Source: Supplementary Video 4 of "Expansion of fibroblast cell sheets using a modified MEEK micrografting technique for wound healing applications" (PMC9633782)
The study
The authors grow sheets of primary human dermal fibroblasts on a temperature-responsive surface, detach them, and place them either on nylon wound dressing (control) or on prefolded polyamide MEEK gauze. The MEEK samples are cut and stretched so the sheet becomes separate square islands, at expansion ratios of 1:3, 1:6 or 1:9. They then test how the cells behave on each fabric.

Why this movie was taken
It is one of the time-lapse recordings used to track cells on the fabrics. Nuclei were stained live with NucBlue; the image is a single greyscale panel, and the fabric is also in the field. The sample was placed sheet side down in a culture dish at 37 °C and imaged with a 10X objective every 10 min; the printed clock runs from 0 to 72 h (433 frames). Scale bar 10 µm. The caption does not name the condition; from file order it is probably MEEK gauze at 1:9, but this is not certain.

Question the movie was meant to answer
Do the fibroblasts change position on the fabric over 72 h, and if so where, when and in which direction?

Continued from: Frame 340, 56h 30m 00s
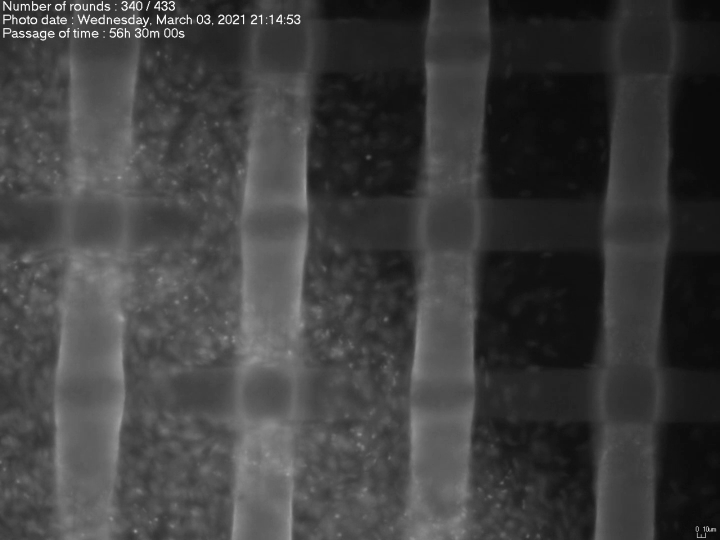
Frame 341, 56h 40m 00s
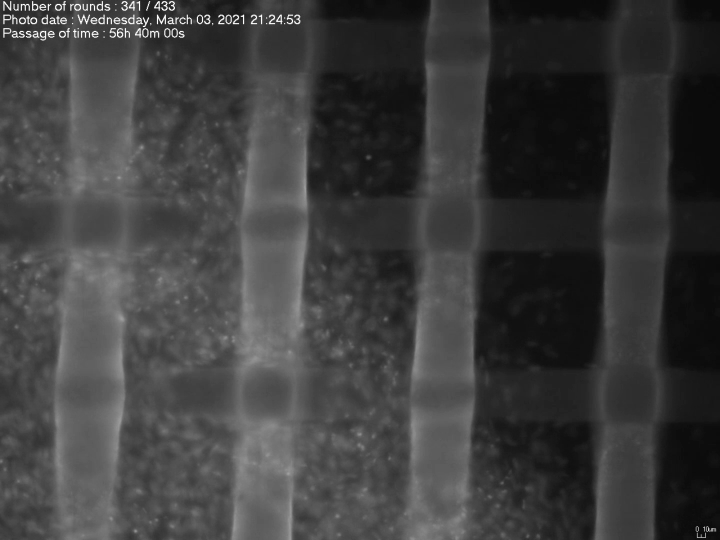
The fibroblasts hold their arrangement over these ten minutes, with no resolvable advance past the third thread and no net flow or contraction in the sheet. Between the first and second threads, the crowded, blurred nuclei keep nearly the same pattern both above and below the lower cross-thread. Small differences in their outlines are no larger than frame-to-frame flicker, so they could hide a micrometre or two of crawling but not a coordinated shift.

The compact spot at the first thread's edge and the closely spaced spots above the second thread's lower crossing also stay in place. They neither separate nor decondense, which adds slightly to the case for condensed nuclei or debris trapped in matrix or against the fabric. The thinly populated space beside the third thread, under the upper cross-thread, neither closes nor widens. The oblique streak on the fourth thread does not return, leaving lasting attachment there unsupported.

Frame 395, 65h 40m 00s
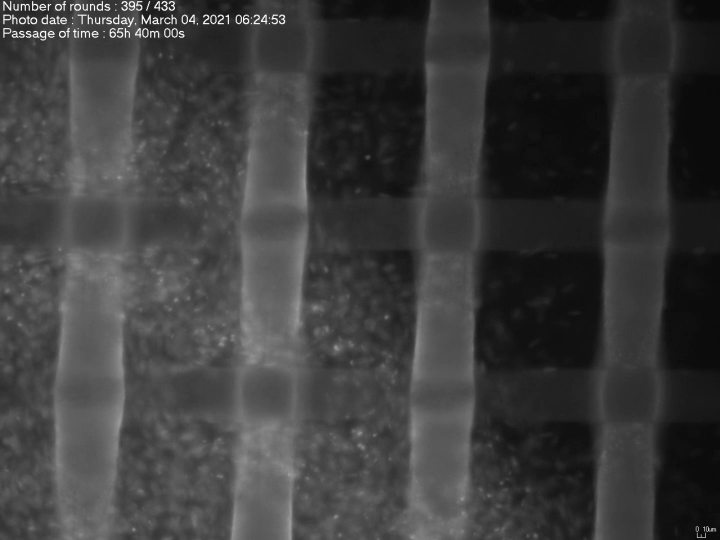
The fibroblasts now change most visibly around the second thread's lower crossing, while the outer cells shift slowly. On the side facing the margin, compact nuclear spots sharpen into a cluster by about 60h, stand out most near 64h and persist to the end. Similar spots group on the inner side, and a curved edge of signal just above the lower cross-thread is clearest around 61h, then softens. Mitotic condensation rarely lasts so long, so some cells are probably dying with condensed chromatin, perhaps after losing adhesion or in a crowded, layered part of the sheet. Spots moving into focus could look the same. The curved edge may be cells and matrix under local tension; just below the cross-thread on the same side, a small dark gap opens from about 63h, but no tear spreads from it.

The hazy interior signal near the first thread dims and its edge spot fades, through nuclear loss, dye fading or defocus. Beyond the third thread, the upper mesh still gains a few nuclei and the middle mesh does not. In the upper mesh, near the fourth thread, a condensed nucleus splits into two at 61h, so division outside the sheet continues into the third day. Movement there is otherwise local, a few micrometres per hour or less.

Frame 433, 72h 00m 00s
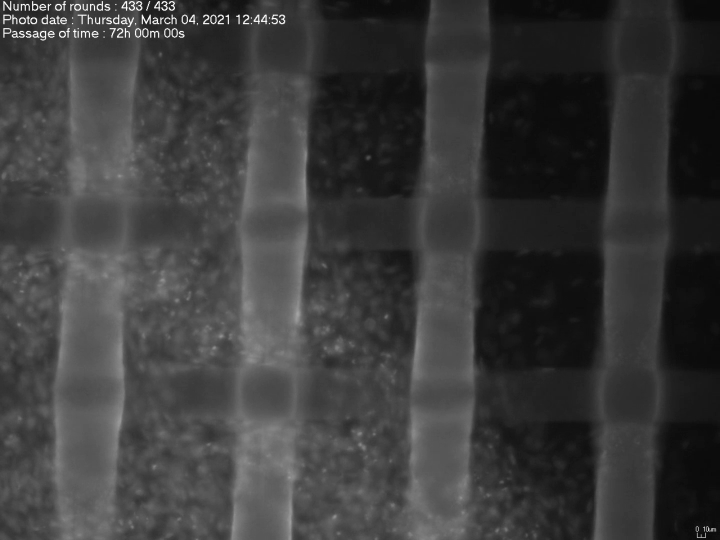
By 72h the fibroblasts have settled into slow local rearrangement, but they now occupy all the outer meshes sparsely. Beyond the third thread about 15 nuclei lie in each of the upper and middle meshes, and beyond the fourth thread nuclei are scattered in every mesh in view, most in the lowest. Outward gain therefore continued well after the sheet's early advance, without ever becoming a packed front. At the cross-thread edge beyond the fourth thread, a bright bar splits into two at about 68h 50m, so even these distant cells are alive and dividing.

Individual movement has slowed: nuclei followed for two hours or more in the middle mesh now make net progress of only about 1–2 µm per hour, against about 5 on the second day's start. Cells gaining neighbours again could explain this, although declining health, light exposure or dye effects could contribute.

Around the second thread's lower crossing, the compact spots on both sides stay largely in place for over six hours, though the margin-facing cluster dims somewhat. That persistence favours dying, condensed nuclei or trapped debris over mitosis. The small gap below the cross-thread persists, and a spot sharpens on the thread's margin-facing edge above the crossing, perhaps an attaching cell or a focus change. The crowded interior neither flows strongly nor contracts visibly, consistent with neighbours and shared matrix restraining its cells.

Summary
Fibroblasts in a sheet are held by neighbours and self-made matrix; at a free edge they can polarise, crawl outward and repel one another on contact. At 0h, packed nuclei end at an oblique, ragged margin, with nearly empty meshes beyond. Margin cells move outward within the first hour, and by 9h 30m they fill much of the space between the second and third threads. The first leaders run along a cross-thread at about 20 µm per hour and near the fourth thread by about 8h. From 16h the population thins as it spreads, filling the middle mesh past the third thread by 24h, the upper one from about 24h to 65h, and reaching past the fourth thread from about 35h. About 20 divisions can be followed as a condensed nucleus splitting in two, most in or near the loosened margin and seven between 17h and 22h 30m. Speeds fall several-fold by the third day. The interior creeps outward about 5 µm in the first 9h and then shifts only micrometres locally. Crawling best explains the spread, with division adding to it, but cell bodies and adhesions are unseen, and dye fading makes late density uncertain.

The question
The movie answers it largely. Yes, the fibroblasts change position: cells at the free margin move outward into cell-poor meshes, first along threads and then across the openings. Comparing 0h, 9h 30m and 23h 50m shows the advance near the third thread best; 35h, 49h 30m and 72h show a slower, sparse gain in the upper mesh and beyond the fourth thread. Interior cells move far less, though blurred, crowded nuclei could hide individual movement. Few whole paths are traceable, and one focal plane cannot separate fabric from dish. The fabric is an open mesh of single threads, unlike the tight weave in the three companion recordings, so this is probably the nylon control rather than MEEK 1:9, and by itself it cannot show what expansion does.

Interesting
First, pioneers follow cross-threads, while later cells occupy open meshes where medium alone cannot support crawling. Cells may therefore use the fabric as a guide and then seed the surface below. I am moderately confident. Confocal z-stacks with an actin or membrane label, then lifting the fabric and counting cells on the dish, would test this.

Second, divisions occur repeatedly at and outside the margin, cluster around 17–22h and are still seen beyond the fourth thread at 68h 50m. Release from crowding may permit cell-cycle re-entry, but blurred interior nuclei would hide divisions there. Confidence is high that cells divide and low that crowding sets where. EdU or Ki67 by distance from the margin, plus mitomycin C to block division, would show its contribution.

Third, compact spots persist around the second thread's lower crossing, most clearly from 60h to 72h, too long for ordinary mitosis. They may be dying cells in a stressed or layered region, or trapped debris; confidence is low to moderate. Live caspase-3/7 and propidium iodide imaging with z-stacks would distinguish these.

